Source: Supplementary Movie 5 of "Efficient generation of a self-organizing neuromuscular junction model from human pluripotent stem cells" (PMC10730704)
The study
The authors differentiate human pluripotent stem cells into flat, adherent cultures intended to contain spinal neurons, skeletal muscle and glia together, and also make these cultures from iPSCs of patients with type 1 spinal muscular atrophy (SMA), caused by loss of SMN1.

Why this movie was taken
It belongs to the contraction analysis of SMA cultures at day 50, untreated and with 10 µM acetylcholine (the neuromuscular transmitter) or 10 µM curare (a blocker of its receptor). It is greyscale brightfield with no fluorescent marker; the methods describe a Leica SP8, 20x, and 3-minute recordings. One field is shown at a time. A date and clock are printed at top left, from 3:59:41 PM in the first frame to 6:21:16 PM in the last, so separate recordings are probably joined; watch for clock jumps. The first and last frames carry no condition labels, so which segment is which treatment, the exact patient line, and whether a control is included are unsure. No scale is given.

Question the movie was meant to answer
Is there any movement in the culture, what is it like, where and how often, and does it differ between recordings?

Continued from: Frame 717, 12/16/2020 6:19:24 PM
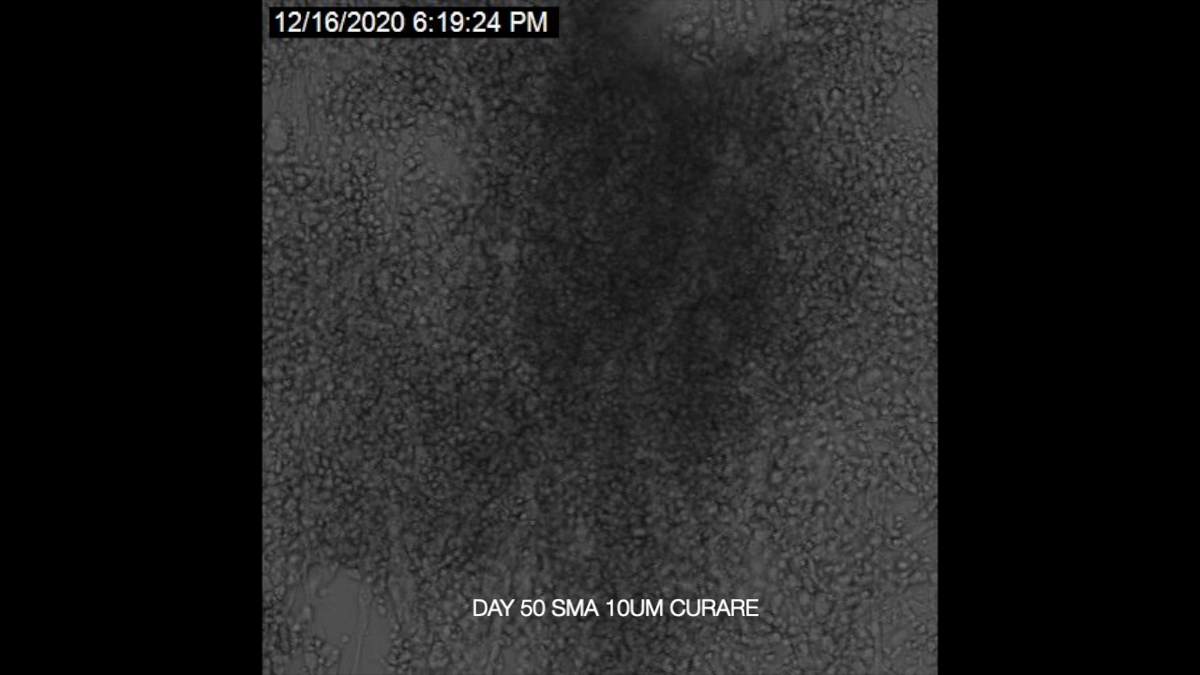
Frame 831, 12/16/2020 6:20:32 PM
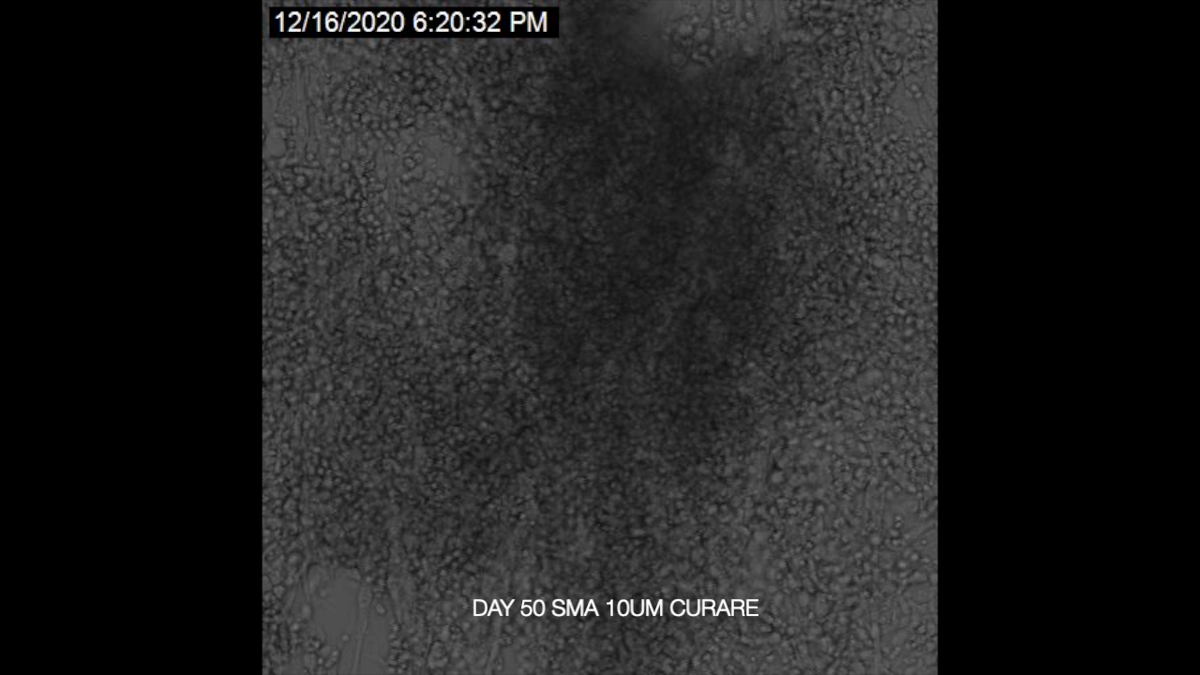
One clear contraction breaks through curare. At 6:19:59 an elongated patch in the carpet left of the thick band, about 2% of the field, jumps along its length by roughly a sixth of a cell's width, holds for two to three seconds and settles most of the way back over about 10 s. Its quick onset and slow recoil match the twitches of the earlier recordings. The rest of the carpet stays still apart from a faint shift at the left margin.

A twitch in the presence of a receptor blocker has two main explanations. The fibre may have fired by itself, as immature myotubes can without nerves, or the block may be incomplete, since curare competes with acetylcholine and some of the earlier dose may remain. A single event cannot decide between them. It does show that the contractile machinery still works, so the general quiet is not explained by muscle that has lost the ability to shorten.

The large body at the upper-left margin stays near its last position but becomes kidney-shaped, still reshaping like a blebbing cell.

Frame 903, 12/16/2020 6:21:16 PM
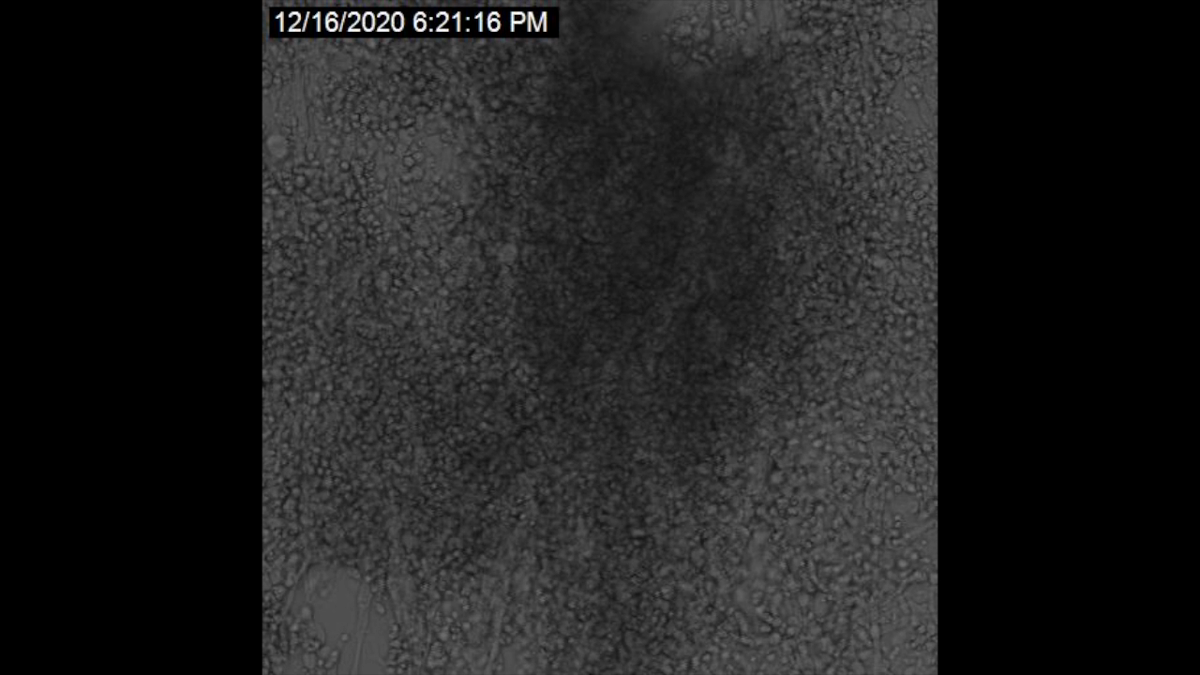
The SMA culture is almost still as the curare recording ends. At 6:21:09 a patch in the carpet left of the thick band gives a faint tug and relaxes within a few seconds, and a few cells at the left margin shift slightly at about the same time; otherwise the carpet and strands hold their places. These weak movements suggest that a little receptor-independent or incompletely blocked firing remains.

The large body at the upper-left margin is the most active object here. It folds into two lobes around 6:20:51, is rounded again by about 6:21:03, and ends close to its starting position. Bulging, collapse and rounding within a minute fit a blebbing cell better than passive drift.

Across the three recordings, twitches are frequent but local without drug, similarly patchy with acetylcholine, and rare with curare. So this SMA field holds working muscle whose activity probably depends largely on muscle acetylcholine receptors, yet it is not recruited as a whole by added transmitter. One field, treated in sequence, cannot separate drug from time, and weak contraction could arise in nerve, junction or muscle.

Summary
The culture was built so that motor neurons release acetylcholine onto muscle nicotinic receptors, triggering depolarization, calcium release and shortening that tugs neighbouring cells. This SMA tissue does contract, weakly and in patches. Untreated (3:59:41–4:02:41), scattered groups of cells jump within about a second and then recover, and pairs of patches move toward each other together, as the ends of a shortening fibre would. With 10 µM acetylcholine (5:53:26–5:56:25) activity stays patchy, with one rhythmic site and one strong, held contraction near the end. With 10 µM curare (6:18:16–6:21:16) the tissue is nearly still, with one clear twitch. The thick band recurs in all three, so the same tissue was probably followed.

Muscle is therefore present, contractile and attached to the carpet. What is lacking is recruitment of the field as a whole, which could fail at nerve, junction or muscle. The clearings hold their size during the baseline, are wider by 5:53:26 and partly covered by 6:18:16; cell loss, settling, fluid exchange or focus could explain this.

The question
Yes, there is movement. It consists of local, elongated tugs, mostly a tenth to a fifth of a cell's width and at most nearly half, with onset within about a second and recovery over one to more than ten seconds. Untreated sites include the left border of the thick band (3:59:49, 4:00:09, 4:01:19, 4:02:22–4:02:28), the carpet left of it and the strands at the margins. Under acetylcholine they include the band's lower right border (5:53:31), a spot near its top (5:55:09–5:56:00, often every 2.5–5 s) and the carpet above the lower-left bare patch (5:56:08, nearly 9% of the field). Under curare one clear twitch occurs left of the band (6:19:59) and a fainter one at 6:21:09.

Comparing moments about 2.4 s apart, local movement appears in 55% of untreated, 45% of acetylcholine and 12% of curare comparisons, moving on average 1.0%, 0.6% and under 0.1% of the field. Acetylcholine thus brings no clear increase, and curare a strong fall. In the study's day 50 recording without an SMA label, the same measure gives 1.6% untreated, 3.6% with acetylcholine and none with curare. That suggests weaker activity and a missing acetylcholine response in SMA, but it is one unmatched field per condition. Run-down with time, the unseen moment of drug addition and missed fast twitches limit the reading, and tissue under the labels could not be judged.

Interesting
1. Paired patches converge in the same instant, for example at 4:00:09 and 4:02:22, about a third of the field apart. This suggests long fibres anchored at both ends beneath the rounded cells. The convergence is clear; that each pair is one fibre is a guess. Imaging calcium and then staining myosin heavy chain in the same field would test it.

2. Twitching nearly stops in curare, but one twitch survives, and acetylcholine recruits no general response. Much of the activity may be receptor-driven while a few fibres fire alone, and receptors may be too few or poorly clustered for a broad response. I am fairly sure of the fall and unsure of its cause. Vehicle-only and washout recordings, tetrodotoxin, receptor staining and motor neuron stimulation would separate these.

3. One large rounded body at the upper-left margin bulges, folds into two lobes and rounds up again under curare, ending near where it began. It is probably a blebbing, perhaps dying, cell. The shape change is clear, its identity is not, and one cell cannot show a drug effect. Viability imaging across treatments would test this.

